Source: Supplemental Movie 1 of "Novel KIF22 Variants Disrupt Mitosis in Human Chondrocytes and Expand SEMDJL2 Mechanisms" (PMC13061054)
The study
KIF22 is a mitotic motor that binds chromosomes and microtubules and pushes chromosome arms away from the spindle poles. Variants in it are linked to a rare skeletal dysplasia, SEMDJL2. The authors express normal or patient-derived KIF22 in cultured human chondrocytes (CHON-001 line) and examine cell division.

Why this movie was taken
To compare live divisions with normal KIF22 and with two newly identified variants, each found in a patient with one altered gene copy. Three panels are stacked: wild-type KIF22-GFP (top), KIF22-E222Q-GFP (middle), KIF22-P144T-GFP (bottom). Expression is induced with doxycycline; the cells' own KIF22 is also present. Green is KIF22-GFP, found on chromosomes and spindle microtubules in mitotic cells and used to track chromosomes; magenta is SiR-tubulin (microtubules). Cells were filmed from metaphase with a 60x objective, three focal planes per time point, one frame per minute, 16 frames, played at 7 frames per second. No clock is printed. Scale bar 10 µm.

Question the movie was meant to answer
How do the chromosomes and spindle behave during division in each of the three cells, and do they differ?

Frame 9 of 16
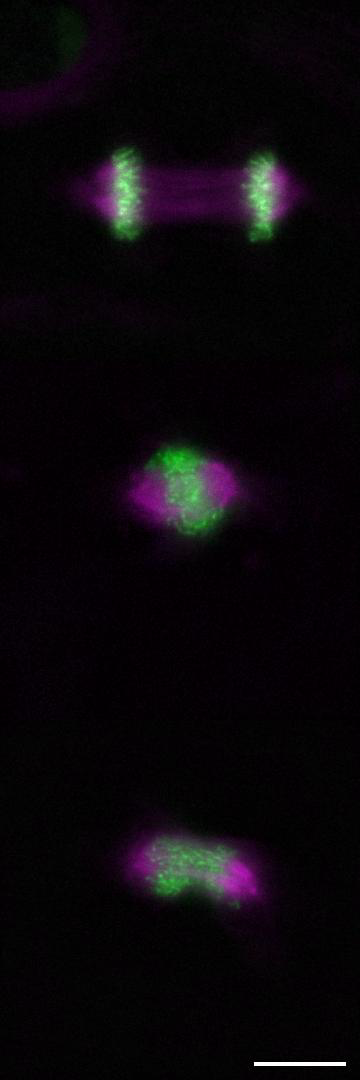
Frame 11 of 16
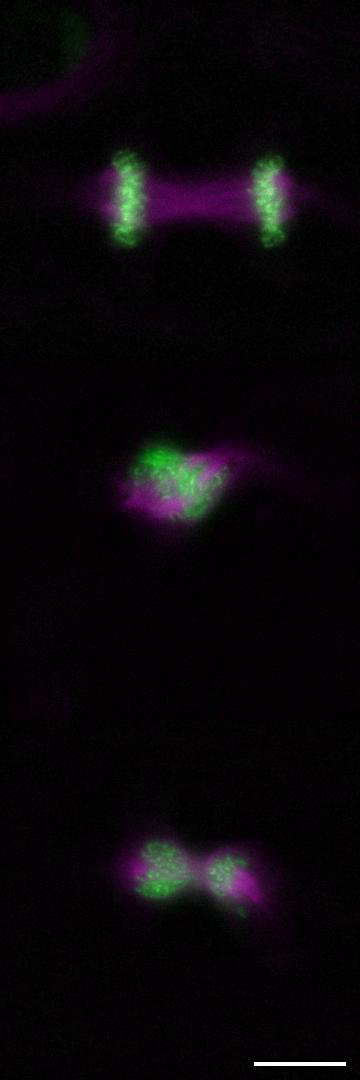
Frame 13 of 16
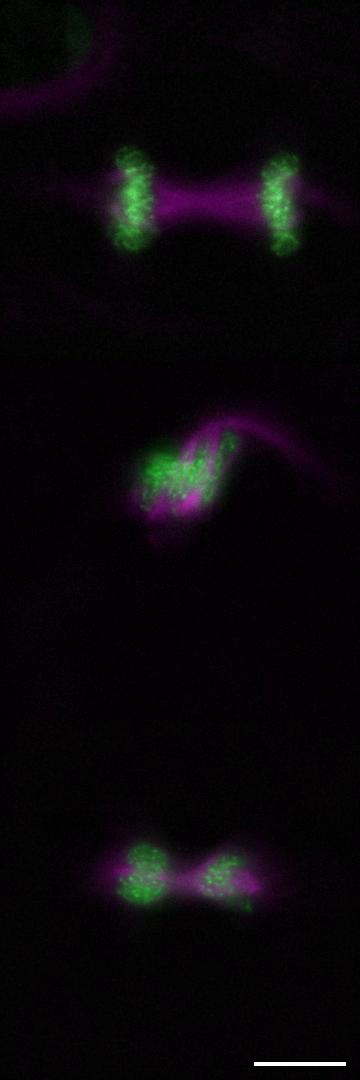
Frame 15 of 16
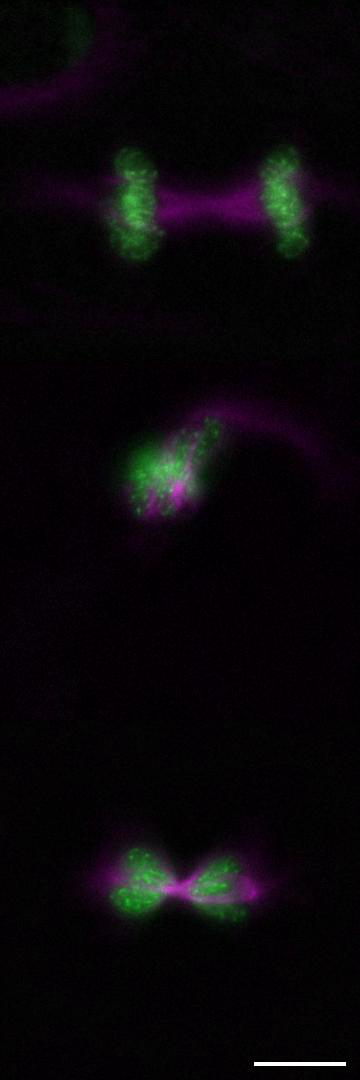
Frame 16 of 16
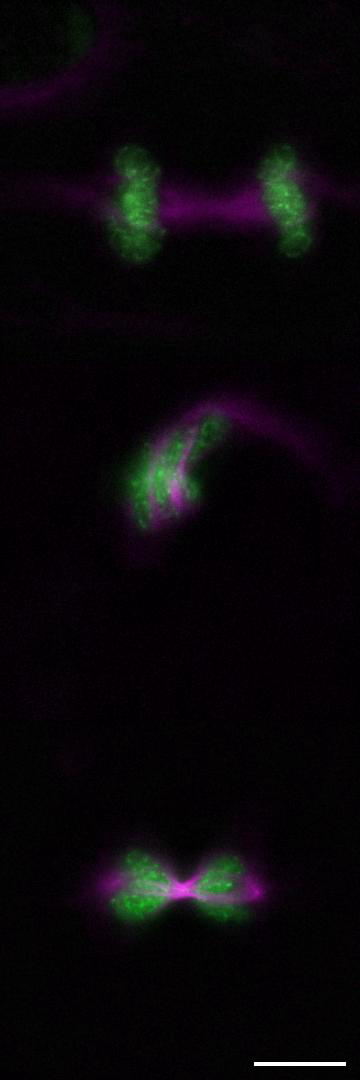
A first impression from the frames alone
P144T apparently cleaves through incompletely segregated chromatin, and its waist ends up narrower than wild type. Seen: P144T chromatin is still one bridging mass at frames 8-9, is pinched into two lobes by frame 10, and tightens to a bright tubulin focus by frames 15-16, while its lobes are only about half as far apart as the wild-type sets. The wild-type interzone starts narrowing over similar frames but stays broader. Established: furrow positioning and ingression follow mitotic exit and central-spindle signalling. Inference: the cytokinetic programme does not wait for the arms to clear, and a short interzone could concentrate equatorial signals and speed ingression. The furrow itself is inferred because no membrane is marked.

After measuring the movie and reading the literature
Mutant cell pinches before its chromosomes separate
In one filmed cell carrying the P144T form of KIF22, the middle appears to pinch while the chromosomes are still one joined mass, but it does not tighten sooner or further than in most control cells, and furrowing at reduced chromosome separation was already measured for related KIF22 mutants.

Cells normally cleave between chromosome sets that have already moved apart. The first reader proposed that the P144T cell cleaves through chromatin that has not, and that its waist becomes narrower than wild type because the space between the sets is short. The first half is supported in the pixels, with the furrow inferred; the second is not. There is one P144T movie cell and no membrane marker.

In that cell, chromatin lengthens to 10.5 µm by frame 5, shortens to 8.5 µm by frame 7, and is still one mass at frames 8-9. A dent appears from below at frame 8 and from both sides by frames 10-12. GFP in the waist falls from 0.86 of the densest slice at frame 8 to 0.51 at frame 10 and 0.22 at frame 12, so the lobes are still joined at frame 10. They end 8.7 µm apart against 16.4 in wild type. Across the three movies a clear pinch over joined chromatin occurs in 2 of 5 mutant cells (P144T and R149Q), weakly in a third, and in none of four controls. Another P144T cell is pinched in Fig. 3A.

The waist comparison depends on the control chosen. P144T ends at 1.7 µm tubulin half-width and its wild-type neighbour at 2.6, at any threshold. But three of four controls end at 1.2-1.7 µm despite long interzones. P144T reaches 3.0 µm 10 min after its chromatin first spreads; three controls take 4, 8 and 11 min. Three other mutant cells with short interzones never reach it. A fixed-level outline even makes P144T the wider cell. The simplest reading is that the Movie 1 wild-type cell is a broad, slow example; with so few cells a small effect cannot be excluded.

The best account is that constriction starts without waiting for chromosomes that persistent KIF22 activity keeps near the equator. Neither the furrow nor the cause was tested here. The source paper plots reduced chromosome and pole separation and shows a pinched P144T cell, but I found no measurement of furrow timing. Thompson et al. (2022) measured the core effect in HeLa cells with a membrane marker: reduced chromosome distance at furrow ingression, and 25-36% cytokinesis failure against 3%. What remains is an example in another variant and cell type.

One open point: the lobes separate just as the waist forms. The furrow may push chromosomes apart, but the poles also separate again, so the movie cannot tell which leads. Many P144T cells with a membrane marker, with and without a myosin inhibitor, would decide.

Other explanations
1. A short interzone accelerates or tightens ingression: about 4%. For: 1.7 vs 2.6 µm against the one Movie 1 wild-type cell, at all three thresholds. Against: three of four controls with long interzones end at 1.2-1.7 µm; time to 3.0 µm in P144T (10 min) is later than in two of three timed controls (4, 8; the third 11); R149Q, R49Q control siRNA and R49Q + KIF22 siRNA have short interzones and never get below 4.0, 5.3 and 3.6 µm in their last frames; the fixed-level outline reverses the order.

2. The Movie 1 wild-type cell is a broad, slow example, so the 'narrower' part is cell-to-cell variation: about 85% for that part only; compatible with the main explanation. For: controls span 1.2-2.6 µm at their last frames. Against: one to two cells per control condition, so a small genotype effect cannot be excluded.

3. No furrow; chromosomes complete a late separation and spindle microtubules bundle: about 15%. For: no membrane marker. Against: one-sided then two-sided dent in the outline, and lobes tapering to the waist.

4. Rotation, projection or focus change: about 5%. For: left pole dims and spindle tilts at frames 7-11. Against: a progressive bow-tie over seven frames.

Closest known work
Nearest: PMC9302971 (Thompson et al. 2022, eLife; passages opened). Same: KIF22 mutants recongress, then separate again; with a membrane marker, distance between chromosome masses at furrow ingression is reduced in R149Q and V475G HeLa cells; furrows begin, and 36% and 25% fail against 3%. Differs: HeLa, not P144T. Left as new: only an example in one more variant and in chondrocytes, without a membrane marker.

PMC1853238 (Plk1, 2007; passages opened): spindle elongation and cytokinesis are separable and independently controlled; different perturbation.

PMC3376741 (chromosomal passenger complex, abscission with DNA at the cleavage site; search abstract only): a later step.

PMC11233920 (KIF22 in chondrocytes; search abstract only): spindle morphology and proliferation; no furrow timing in the abstract.

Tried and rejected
First automated axis fit failed on wild-type frames 4-8 and some other cells; redone and repeated at three thresholds with an automatic onset, the first frame with chromatin 1.25 times longer than frame 1. Before the interzone has clear tubulin the width is unreliable (Movie 1 wild type before frame 9, GFP + KIF22 siRNA before frame 9), so those values were ignored and the latter cell was not timed. 65% widths are noisy for P144T before frame 9. 'Narrower than wild type' tested against four control cells: fails as a genotype difference. Fixed-level outline: reverses the order, but is display-dependent. Faster ingression with short separation: not seen. E222Q late FWHM of about 1.5-2 µm follows a bent tubulin strand and was not counted as a waist.

